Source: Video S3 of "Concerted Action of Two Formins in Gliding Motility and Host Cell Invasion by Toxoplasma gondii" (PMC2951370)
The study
The authors examine two Toxoplasma formins, TgFRM1 and TgFRM2, proteins of a family that assembles actin filaments. To interfere with each one, they express a mutated copy of its FH2 domain, designed to pair with the parasite's own formin but not to work on actin. The copy is fused to a destabilization domain (DD), so it accumulates only when the compound Shld-1 is added.

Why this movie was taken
It is part of live filming of gliding, which in this parasite can be circular, helical or twirling. The line is DD-F2-R/A (mutated TgFRM2 FH2 domain, RH strain), treated with Shld-1. Freshly released parasites are in Ringer medium on poly-L-lysine-coated glass at 37°C. Bright field, single panel, no fluorescent marker. Recorded at 1.47 frames per second for 1 min 8 s and shown at 5X speed; the printed clock reaches only about 13 s, so it may show playback time. Scale bar 19.2 pixels, about 5 µm at the stated 0.26 µm/pixel.

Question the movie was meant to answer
How does a parasite carrying the stabilized mutant TgFRM2 domain move on the glass over about one minute?

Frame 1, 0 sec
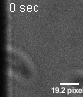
The cell here is a *Toxoplasma* tachyzoite, a crescent-shaped parasite that crosses surfaces without cilia, pseudopods or much shape change. In work on this parasite, myosin A, anchored to the inner membrane complex just under the plasma membrane, pulls short actin filaments rearward. Those filaments are coupled to secreted adhesins such as MIC2 that grip the substrate, so the body is driven forward. The curved body and its spiral of subpellicular microtubules probably help set the path: circles when lying on its side, helical rolls, or upright twirling on the posterior end.

Because the parasite's actin is mostly unpolymerized and its filaments are short-lived, the motor needs continual nucleation, which formins can supply. Shld-1 stabilizes the mutant FH2 domain, which should pair with native TgFRM2 and poison its actin assembly. The movie asks what gliding remains.

At the start, one parasite lies partly in view at the field's edge, its body refracting light as a dark core with a bright, bowed rim. The visible part spans roughly 7 µm, about tachyzoite size, suggesting it lies along the glass rather than upright. Another object, perhaps a second parasite, just enters the opposite edge. Neither polarity nor motion can be read from one frame.

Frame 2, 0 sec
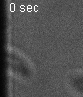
Neither parasite makes a clear glide in this short interval. The tachyzoite at the edge keeps the same position and curved outline, with its dark body shifting no more than a few tenths of a micrometre, too little to separate from flicker or a slight rocking of the cell. The object at the opposite edge now shows a dark core and pale rim like the first, so it is probably a second parasite. The scale bar had covered part of it, so its fuller appearance is not evidence that it moved in.

Gliding tachyzoites commonly travel about 1 to 3 µm per second, so even one recording interval of about 0.7 s could give a visible step. The motor is probably not producing net traction yet, but a brief pause does not show that mutant TgFRM2 has blocked actin assembly: normal parasites also rest between glides, and poly-L-lysine can hold cells down.

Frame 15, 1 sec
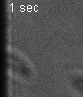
Both parasites are still stationary, now for long enough that this is a real pause and not just a gap between steps. If the clock shows playback time, as the 5X speed suggests, roughly 9 to 10 s of real time have passed. At typical gliding speeds a tachyzoite would have covered at least its own length. Instead, the curved outline of the parasite at the edge stays in place, and slight changes at its tip and dark core come and go without adding up to a displacement.

The cell also does not drift, flip or jitter as a loose one might, so it is probably held to the glass, by secreted adhesins, by the charged poly-L-lysine coating, or both. Holding on is not traction, however: gliding also needs actin filaments that myosin A can pull rearward. Filament supply may be low here, but an unstarted glide or overly tight sticking would look the same.

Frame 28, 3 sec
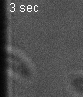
Both parasites remain parked, and the pause now covers roughly 15 to 20 s of real time if the clock shows playback time. At usual speeds a gliding tachyzoite would have gone several body lengths, yet the dark body and bowed rim of the parasite at the edge keep their place and orientation. Its curve does not sweep round as in circling, flip over as in a helical turn, or rise and spin as in twirling, so no gliding mode is under way. The far rim looks a little broader and the near one fainter, which could be slight rocking but fits small focus changes equally well.

If the mutant domain is limiting TgFRM2's filaments, myosin A may have too little actin to pull on. TgFRM1 could still supply some, however, and the second parasite's stillness could reflect a shared sticky surface as readily as a shared actin defect.

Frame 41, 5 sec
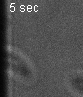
Neither parasite moves over this interval, extending the pause to roughly 25 to 28 s of real time, about 40% of the recording. The tachyzoite at the edge keeps its curve, orientation and the position of its dark body, and the second parasite stays put too. The edge parasite's rim sharpens and softens from frame to frame without a trend, which weakens the earlier suggestion of rocking and favours small focus or noise fluctuations.

The longer pause brings a step upstream of actin into question. In other work, gliding starts when a rise in cytosolic calcium triggers adhesin secretion from the micronemes and activates the motor. A parasite that has not received that signal, or is no longer viable, would lie as still as one whose mutant TgFRM2 domain has cut filament supply. Neither cell visibly flexes or makes a brief, failed lurch, so nothing here shows a motor trying to pull; where the block lies remains open.

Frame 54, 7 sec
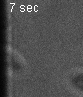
The tachyzoite at the edge breaks its long pause with one abrupt step, about 29 s into the recording if the clock shows playback time. Its dark core jumps back about 1.5 µm, roughly along the body axis and partly out of view, within a single recording interval of about 0.7 s. It creeps back up to another 1 µm over the next 2 to 3 s, then holds its new position for the remaining 4 to 5 s. The second parasite makes no matching step, only a later sideways creep of about 0.5 µm, so this is the cell's own movement, not stage drift.

The step falls within normal gliding speed, which suggests that myosin A briefly had enough actin and adhesin grip to produce traction, perhaps from residual TgFRM2, TgFRM1 or both. It makes a dead or permanently stuck cell, which I left open earlier, unlikely here. The stop could mean a short actin supply running out, renewed sticking or an ordinary rest. With most of the body hidden, a forward glide cannot be told from part of a helical flip, or from a passive release of tension.

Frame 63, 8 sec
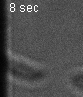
The tachyzoite at the edge now starts to glide, moving end-first into the open glass, and it seems to roll as it sets off. It creeps about 1 µm at first, then surges: the front of its dark body advances roughly 5 µm in the last 2 s or so of real time, if the clock shows playback time. Both rims and a longer stretch of body emerge together, so the whole cell is translating rather than extending. The flank that bowed outward throughout the long rest straightens within about 1.5 s, while the opposite flank becomes the rounded one. The simplest reading is a turn about the long axis that lays the crescent on its other side, although the hidden rear leaves this a probable roll rather than a proven one.

The surge averages about 2 to 2.5 µm per second and peaks near 3, within usual gliding rates, so myosin A probably has enough filaments and adhesin grip for full traction despite the mutant TgFRM2 domain. In helical gliding the parasite rolls 180° about its curved axis as it travels (PMC3906025), so this could be part of a helical turn or the step that places the cell on the side from which it circles.

Tachyzoites normally glide apical end first, so this reversal makes the earlier pull-back look less like forward gliding and more like recoil, repositioning or one stroke of the back-and-forth 'patch' gliding described in this parasite (PMC11631758). The second parasite stays put, arguing against flow or stage drift.

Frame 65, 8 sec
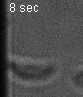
The tachyzoite keeps gliding and is now turning as it goes. Its leading end advances about 1 µm, then a little under 2 µm, over two recording steps, roughly 2 µm per second if the clock shows playback time. That is within the usual gliding range, so myosin A is probably still engaging actin filaments linked to gripping adhesins.

More of the crescent is exposed, and the inner flank, straight a moment ago, becomes slightly concave. The apparent roll at the start of the glide has therefore probably finished, with the concave side now facing opposite to the side it faced at rest. From here the leading end swings toward that concave side, so the body follows a bend in the sense of its own curvature, as expected if it glides on its side and the microtubule-supported shape steers it. This favours circular gliding, counterclockwise as viewed, which is the usual sense on glass; helical glides arc clockwise while the cell rolls (PMC3906025). A second roll would be needed to continue a helical cycle.

Traction has now lasted several recording steps, so any loss of TgFRM2 activity is not abolishing gliding in this cell. The second parasite shows no large travel.

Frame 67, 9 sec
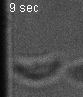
The tachyzoite keeps gliding along a counterclockwise arc without losing speed: its leading end advances about 1 µm in the first recording step and about 1.4 µm in the second, 1.6 to 2 µm per second if the clock shows playback time. The trailing end has come clear of the field edge, so almost the whole crescent is exposed. The body slides along its own bend, its leading end turning toward the concave side with no further change in the sense of the curve, which strengthens circular gliding over a continuing helical roll. Myosin A is probably still pulling on adhesin-linked actin.

The second parasite now moves too, shifting sideways by about 1.5 µm, nearly all of it in the first step, and reaching further into view. It therefore no longer serves as a fixed reference, though its different direction still argues against shared drift. It moves toward the glider rather than being pushed away, so it may be starting to glide or pivoting on an attachment. The two cells' halos now merge, so contact or dragging remains possible.

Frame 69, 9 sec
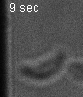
The tachyzoite keeps gliding on its counterclockwise arc, with step-to-step variation but no steady slowing: its leading end advances about 1.7 µm in the first recording step and about 0.7 µm in the second, and the body as a whole moves about 1.2 and 0.7 µm. The trailing end follows into the path the body has just occupied, leaving the whole crescent exposed. The long axis turns roughly 15 to 20° toward the concave side, while the curve is neither flattened nor reversed. Circular gliding therefore gains further support, with myosin A probably still pulling adhesin-linked actin along the side that faces the glass.

The shorter second step might reflect fewer usable filaments as mutant FH2 ties up TgFRM2, but ordinary speed variation or a neighbour in the way would look the same. The second parasite's near end also lurches by about 1 µm and partly returns, first in much the same direction as the glider's front. The two cells lie nearly flank to flank, so dragging by contact becomes more plausible, though its own gliding or pivoting remains possible.

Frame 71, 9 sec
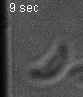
The tachyzoite keeps gliding counterclockwise at an undiminished pace. Both ends move along the arc by roughly 2.5 to 3 µm over two recording steps, about 2 µm per second at the tips and about 1.5 µm per second for the body's centre, if the clock shows playback time. The shorter step just before was therefore ordinary variation rather than the start of a decline. The body axis turns about 20° and the curve keeps its sense, so no further roll has begun. That travel per turn implies a path radius of around 6 µm, about half the exposed body length, as expected if the rigid, microtubule-supported crescent steers the cell.

Myosin A is probably still pulling on usable actin. TgFRM1, or TgFRM2 that escaped the mutant domain, could supply it; at this speed nothing in the motion itself suggests a filament shortage.

The second parasite no longer follows the glider: its near rim tilts and shifts slightly away while the glider's front moves on. This weakens my earlier suggestion of dragging and favours pivoting, its own movement or a nudge from the passing cell.

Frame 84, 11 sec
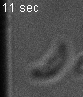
The glider has stopped, and it did so abruptly. It is already stationary at the first recording step of this interval, about 0.7 s after moving at about 1.5 to 2 µm per second. Over the roughly 9 s of real time that follow, if the clock shows playback time, both ends stay within a few tenths of a micrometre. The crescent keeps its curve and orientation and lies steady, probably still gripping the glass without net traction. It completed only part of a counterclockwise circle.

A sudden arrest looks less like a motor running gradually short of filaments and more like a clutch letting go or an adhesion locking, though a fast loss of filaments or of the calcium signal, or an ordinary rest, remains possible. The leading end faces open glass, but the neighbour lies against the convex flank, so contact there cannot be excluded. Mutant TgFRM2 could contribute, but this cell cannot show it.

The second parasite first edges in slightly, then withdraws by about 2 µm within 4 s, its rim steepening, and afterwards rocks by about 1 µm at the field's edge. Because it moves while the glider is parked, dragging now looks unlikely. It is probably gliding, rolling or pivoting by itself.

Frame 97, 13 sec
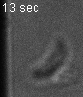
The second parasite is now the active one: it reorients, tips up on end, then closes against the parked glider. Over roughly 9 s of real time, if the clock shows playback time, its long rim steepens and slides along the field's edge. The cell then shows a compact, rounded profile with a bright centre for about 5 s. Parasites tipped upright on the glass during helical flips look like this, because the light passes along the body, so it is probably standing partly upright and pivoting, rocking or twirling on one end. In the last 2 s it moves in against the glider's convex flank and the rounded profile is lost, as if the body tips over or under its neighbour; a bright patch then appears on that flank and shifts about 3 µm along it. Twirling proper would need the body to be seen turning about its axis, which is not resolved here.

The first parasite makes only a small lurch, early in the interval: its leading end advances about 1 µm in all and its axis turns about 7°, after which it stays put. It is not displaced when the other arrives, so it is probably well anchored. Both cells thus move in bouts: mutant TgFRM2 has not abolished motility here, but whether it shortens the bouts needs comparison with untreated parasites.

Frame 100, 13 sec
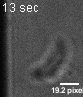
The first parasite stays parked as the recording ends, with the second probably still pressed against it. Over about 2 s of real time, if the clock shows playback time, the upright, rounded profile of the second cell does not return, and its outline beyond the glider fades to a thin line. Bright patches along the glider's convex flank persist to the end, however, so the second cell has probably tipped against, over or under that flank rather than left. Its brief approach is as well explained by a tilting or rolling body as by gliding traction.

The first parasite keeps its crescent and both end positions to within a few tenths of a micrometre, so it is probably still gripping the glass without net traction. Over the minute it rested, pulled back, probably rolled, made one partial counterclockwise circle and rested again. Enough actin for gliding therefore remained despite the mutant TgFRM2 domain, perhaps through TgFRM1 or incomplete inhibition. In later knockout work, losing FRM1 abolished gliding whereas losing FRM2 and FRM3 together caused no motility defect (PMC6372287), which favours TgFRM1 as the source. One cell cannot show whether the long rests reflect the mutant domain.

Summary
*Toxoplasma* tachyzoites glide when myosin A pulls short actin filaments coupled to substrate-gripping adhesins; the rigid, curved body probably steers the path. Here Shld-1 stabilizes a mutant FH2 domain meant to disable TgFRM2, one possible source of those filaments. Assuming the clock is playback time (×5 for real time), the main parasite rested for about 29 s, stepped back abruptly (clock 5), paused about 10 s, then surged end-first near clock 8 (about 40 s). As it set off, its outward-bowed flank straightened and then became the concave one, so it probably rolled onto its other side. It then followed a counterclockwise arc with its leading end at about 2 µm per second and no steady slowing. It stopped within one recording step at clock 9 (about 48 s) and stayed parked apart from one lurch of about 1 µm. Its axis had turned roughly a quarter circle. A second, mostly hidden parasite shifted from clock 8–9, showed a compact, bright-centred profile for about 5 s around clock 12, probably partly upright, and ended against the first cell's flank.

These speeds carry a caveat: at the stated scale the crescent spans about 12 µm (the untreated parasite below is as long), against the usual 6–7 µm, so my distances and speeds may be up to twice too high.

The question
Partly. The parasite can still glide: after a long rest it makes one counterclockwise bout of about 8 s and stops with less than half a circle completed. The clock 0 and 3 frames show the rest, clock 8 to 9 the probable roll, travel and turning, and clock 13 the parked crescent. Circular gliding fits the arc best, but the roll at its start leaves an interrupted helical glide possible. The main parasite did not twirl. In the study's untreated movie of the same line (Video S1), one parasite circles counterclockwise almost without pause, for about 2.7 turns, at a median of 1.7 µm per second. The treated cell moves at a similar speed while moving, so the visible difference is in how long it keeps going. With one cell of each kind, this contrast cannot be assigned to TgFRM2. In later knockout work, FRM1 loss abolished gliding, but loss of FRM2 and FRM3 left it normal (PMC6372287), so an effect of the mutant domain on other actin assembly, or chance choice of cell, must be considered.

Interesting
1. The parasite pulled back about 2 µm, then glided the other way after probably rolling. This could be adhesive recoil, repositioning, or a reversal like the back-and-forth patch gliding reported in this parasite (PMC11631758). The displacement is clear and the change of profile fairly clear; the cause is uncertain. An apical marker with faster whole-cell imaging, with and without cytochalasin D, would help.

2. The glide kept its pace and then stopped abruptly. A sudden adhesion lock or loss of coupling fits better than a gradual decline in filaments, but calcium or rapid filament loss could also set bout length. I am fairly sure of the abruptness, but not of its cause. Calcium and actin reporters could be imaged across many bouts, with and without Shld-1, on different coatings.

3. The second parasite began shifting as the first glided close by, and later tipped up and moved against it while it was parked. Contact may have triggered it, or it may have started independently. Confidence is low, because most of this cell was hidden. Comparing start times in many near and distant pairs would test for coupling.

